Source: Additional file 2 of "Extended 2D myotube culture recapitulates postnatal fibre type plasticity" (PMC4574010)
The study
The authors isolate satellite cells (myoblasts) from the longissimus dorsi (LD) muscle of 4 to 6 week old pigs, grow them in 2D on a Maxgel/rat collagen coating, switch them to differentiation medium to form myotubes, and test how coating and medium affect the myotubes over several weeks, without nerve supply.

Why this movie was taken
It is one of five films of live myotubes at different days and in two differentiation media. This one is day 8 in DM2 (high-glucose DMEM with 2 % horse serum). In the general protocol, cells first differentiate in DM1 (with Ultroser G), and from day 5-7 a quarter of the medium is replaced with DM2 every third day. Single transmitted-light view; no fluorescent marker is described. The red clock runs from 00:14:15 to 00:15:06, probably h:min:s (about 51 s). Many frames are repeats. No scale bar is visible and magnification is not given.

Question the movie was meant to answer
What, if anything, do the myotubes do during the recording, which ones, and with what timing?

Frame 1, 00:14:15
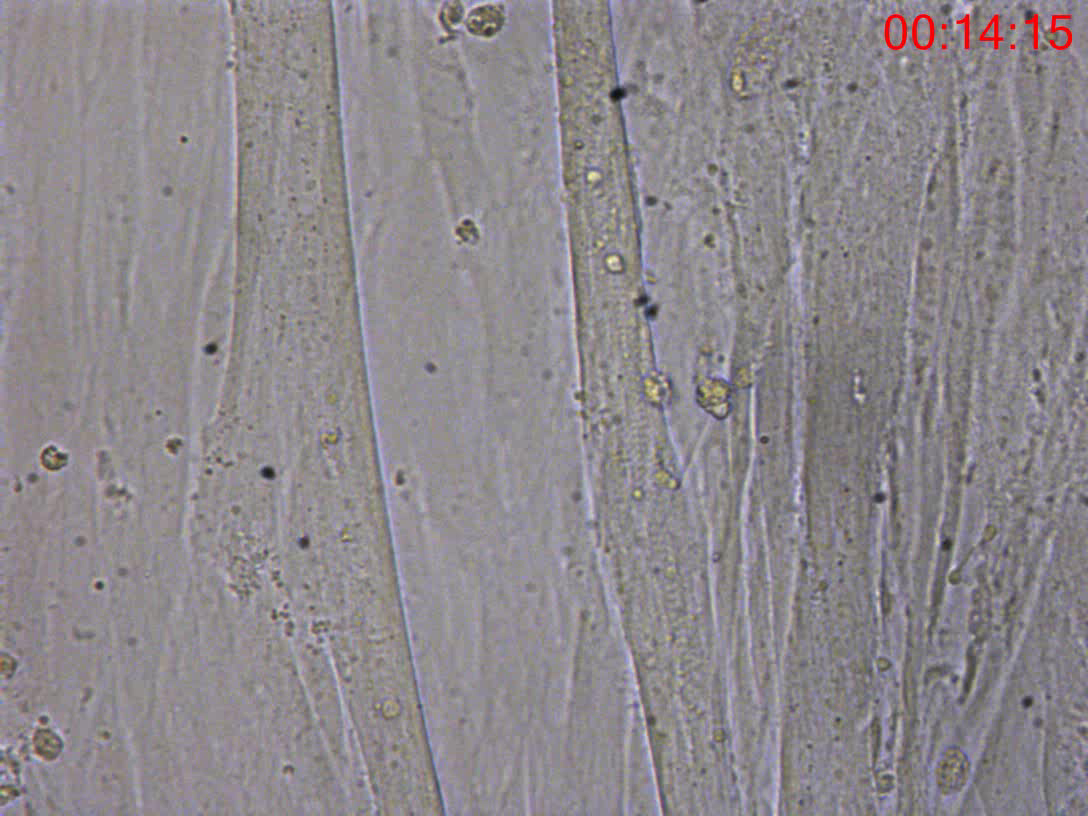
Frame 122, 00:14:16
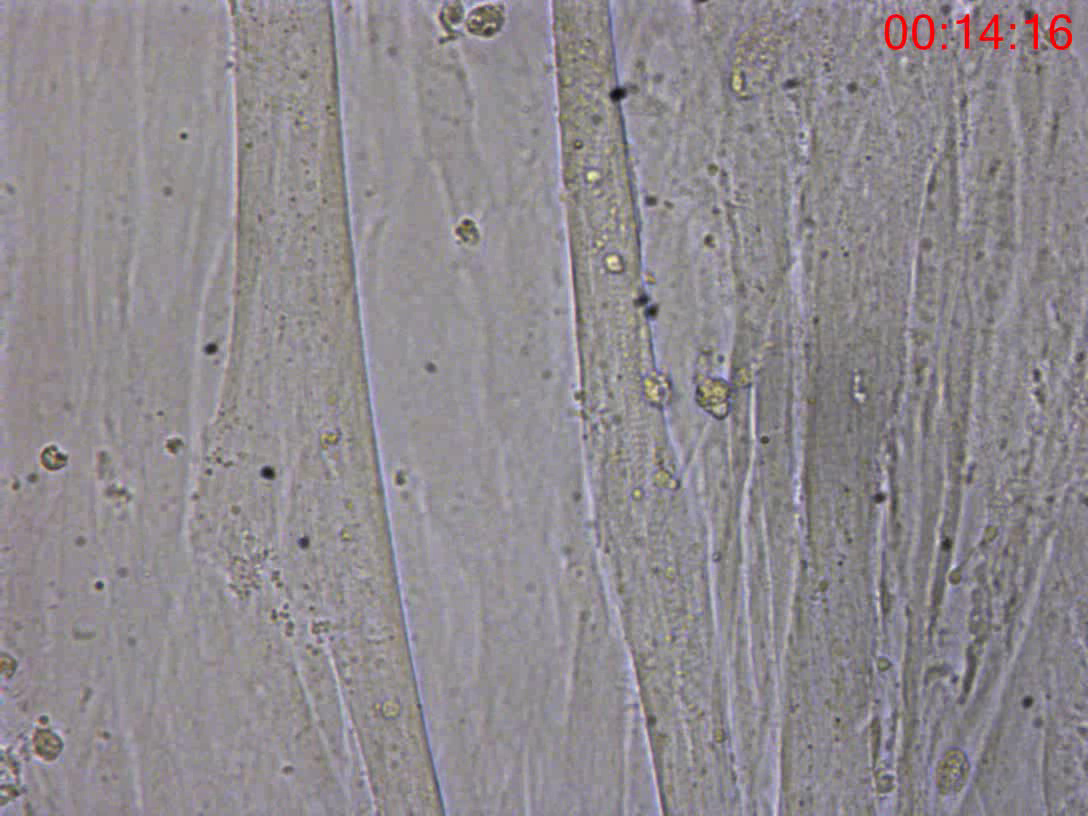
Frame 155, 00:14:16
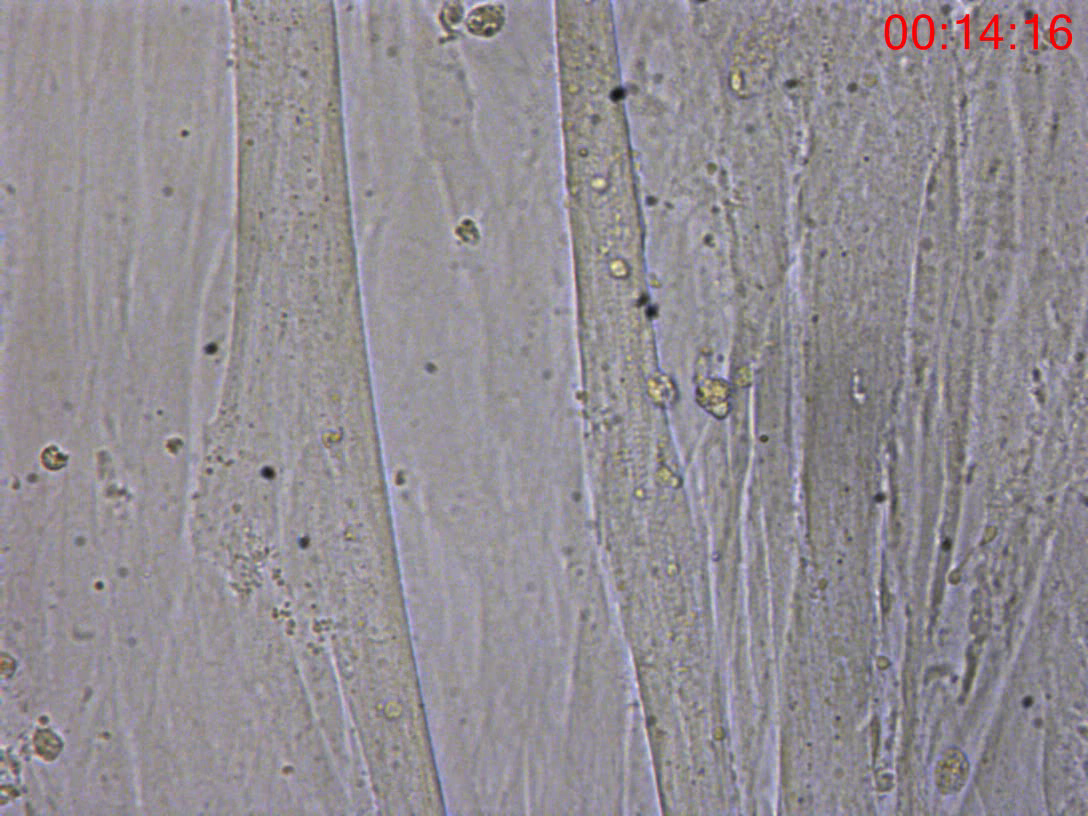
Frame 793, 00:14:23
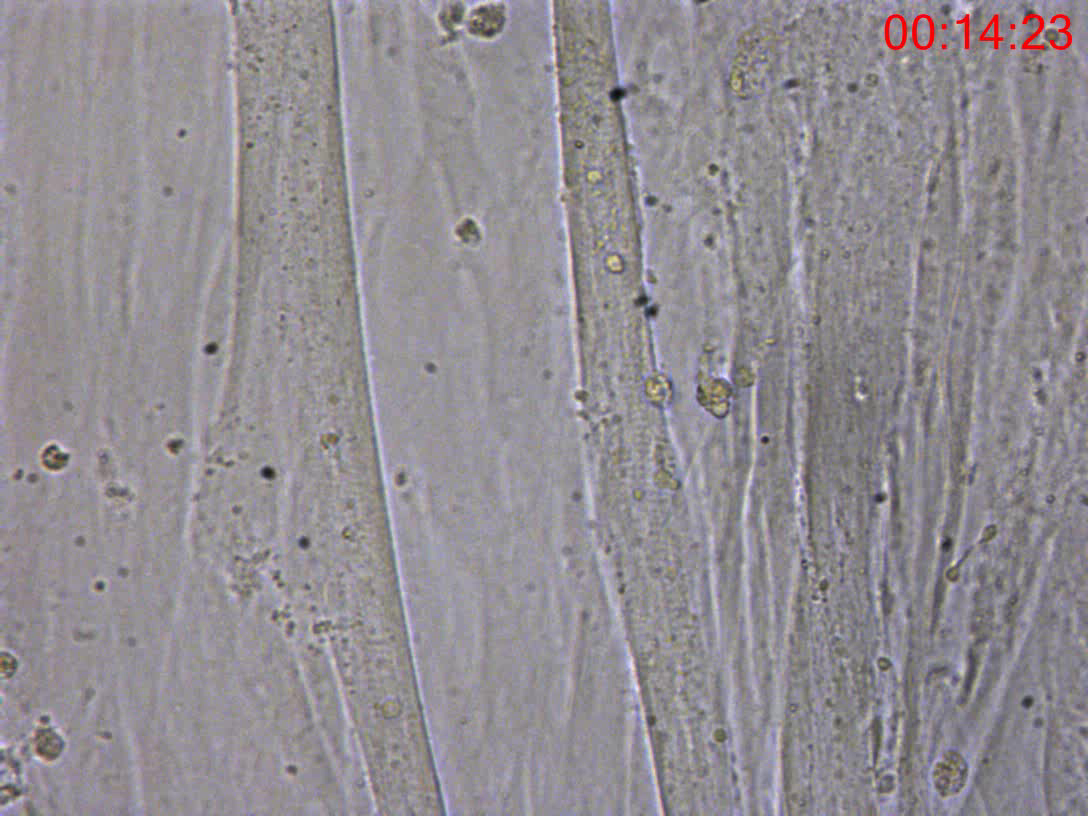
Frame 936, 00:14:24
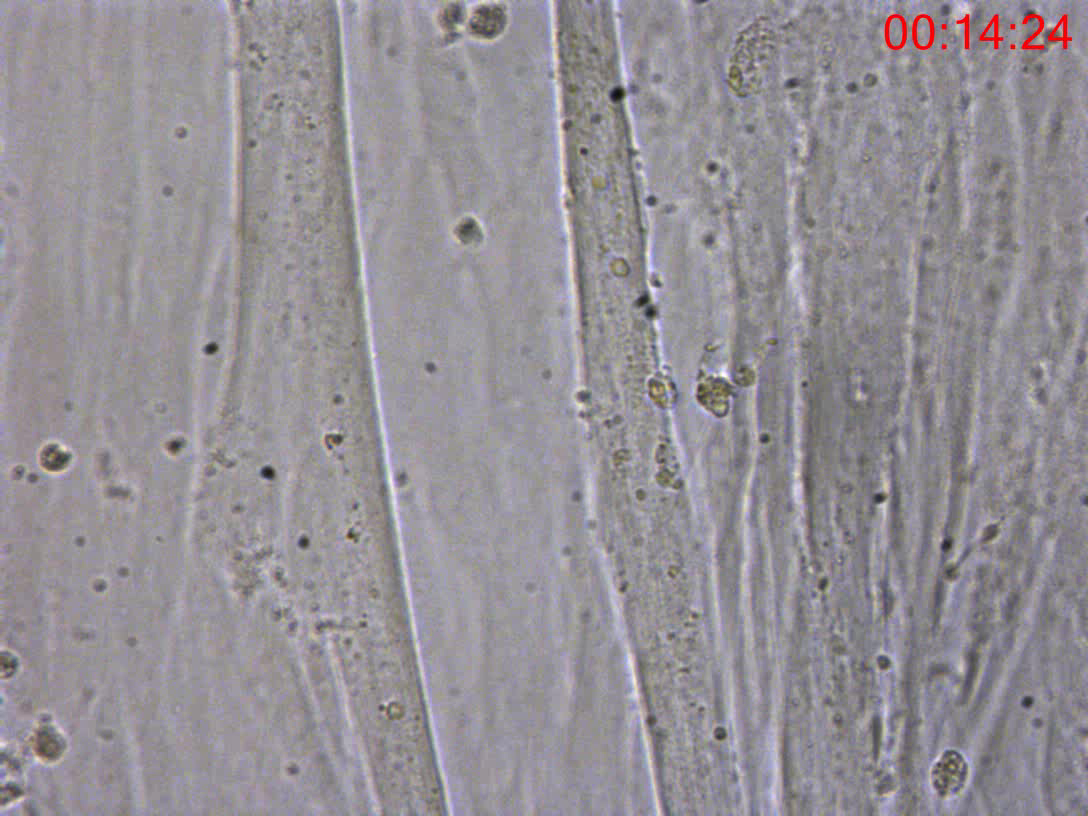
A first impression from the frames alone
Two separated myotubes move in the same beat while the material between them stays still. Seen, from the notes: the broad tube shifts toward the middle tube in all of about fifty beats, starting within about a tenth of a second of it, and its upper contents move up while the middle tube's droplets move down. The granular body between them holds still in the frames shown here. Inference: sideways dragging through the matrix should move that body and should not reverse the lengthwise direction. A junction or shared electrical trigger outside the view, or a mechanical join there, fits better. Known: cultured myotubes of other species can be electrically connected or fire together. The notes also say two regions of the day-4 film move at different rates, so shared timing is not automatic. The visible broad tube does not clearly shorten, so its own contraction is unproven.

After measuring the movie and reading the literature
Two separated pig myotubes beat in step
In one film of a nerve-free pig muscle culture, two muscle tubes separated by almost still material moved together on all 29 beats that could be measured cleanly, which fits a shared electrical trigger outside the picture, although that cause was not tested and similar behaviour is known in rodent cultures.

What would decide the cause cannot be run on these films: there is no calcium or voltage signal, no block or cut, and no view of the tube ends. What follows is motion, and the mechanism is inferred.

The motion is real. In one pair of tubes in one film, 45 of 50 middle-tube movement peaks fall in the same kept frame (0.09 s) as a broad-tube peak, where shuffled intervals give at most 22. I read the other five as peak-picking errors or a focus or exposure change, but do not count them. In steady focus 22 of 22 beats match, with less than about one frame of lag.

Beat by beat, in 29 clean beats before and after the focus change, the broad tube moves right in 29 of 29, and its upper part moves up while the middle tube's upper part moves down in 29 of 29. The first reader's reversal holds only there: both lower parts move up, also in 29 of 29. The middle tube converges on a point near mid-frame.

The body between the tubes is nearly, not perfectly, still. It moves under a quarter of the broad edge in 29 of 29 beats, by about 0.1 pixel, but rightward in 25 of 29, so there is slight coupling, about 5 % of the edge motion. The map falls near zero and rises again. Sideways drag through the imaged layer is therefore not the main cause.

The broad tube's upward motion is larger at the top than in every lower window in 29 of 29 beats, so its pull seems to come from above the view. A join to the visible middle tube predicts otherwise. Against a neat account, the fall-off is not monotonic, and the broad tube does not shorten in view. I favour one electrical unit, branched or joined outside the view (about 60 %). A mechanical join to another contracting mass above (about 30 %) is not excluded.

On day 9 two tubes that meet in view share 12 of 12 beats while a close neighbour beats nine times on its own. Day 4 shows no 1:1 beat (35 and 10), with an uncertain excess of shared starts. Days 27 and 60 cannot test it.

The source paper reports regular contractions but, in the parts read, no timing between tubes; Figs 1b and 2d show branching or converging tubes. Synchronised, electrically linked nerve-free myotubes are known in mouse and rat. What is left as new is a measured pig example.

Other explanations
1. Mechanical join outside the view to a contracting mass above, other than the visible middle-tube segment: about 30 %. Fits the upward pull, near-zero lag and similar waveforms. Nothing here excludes it.
2. Sideways drag through the matrix: about 4 % as the main cause. For: the body moves rightward in 25 of 29 beats, about 0.1 px, so slight coupling exists. Against: that is about 5 % of the edge motion, and the field drops near zero and rises again between tubes. Layers out of focus were not imaged.
3. Coupling through the flat cells of the gap: about 4 %. Non-contractile cells need not move; untested. Day 9's independent neighbour speaks mildly against.
4. Stage, camera or focus motion: about 1 %. Against: left field 0.005±0.019 px and opposite directions in one frame.
5. Independent pacemakers with equal rates: about 1 %. Against: 45 versus at most 22 by shuffle.

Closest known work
Nearest: PMC6190753 (opened), primary mouse myotubes without nerve on a microelectrode array; once mature, activity is synchronised across the chip, propagating at about 0.2 m/s, and it cites Nag and Foster 1981 for the majority of myotubes contracting in unison (that paper not opened). Same: nerve-free myotubes acting together. Left as new here: pig, day 8, and a displacement map showing one pair in step across a nearly still gap.
PMC5095645 (opened): rat myotubes; near-synchronous and propagating field potentials, read as electrical interconnection by unfinished fusion or branching. Same proposed mechanism; electrodes, no motion tracking.
PMC10427763 (opened): particle image velocimetry of light-driven single myotubes; same kind of measurement, no synchrony between tubes in the passages read.
PMC4574010 (source, opened): see above.

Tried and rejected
Sub-frame lag as a test of electrical versus mechanical coupling: both predict near zero, and frame blending is not fully excluded. Gap template projection spiked only in selected frames, attributed to self-inclusion and replaced by window tracking. Waveform comparison not decisive. Day 4 as a clean independent control: weakened by a check. The middle tube's percentage shortening is not claimed, as droplet motion at y180-260 may include out-of-plane movement; its y20-100 window is unstable (v +0.6 early, 0.0 late). A single lengthening figure for the broad tube is dropped because the profile is not monotonic. The visible third strip was not analysed as a separate tube.

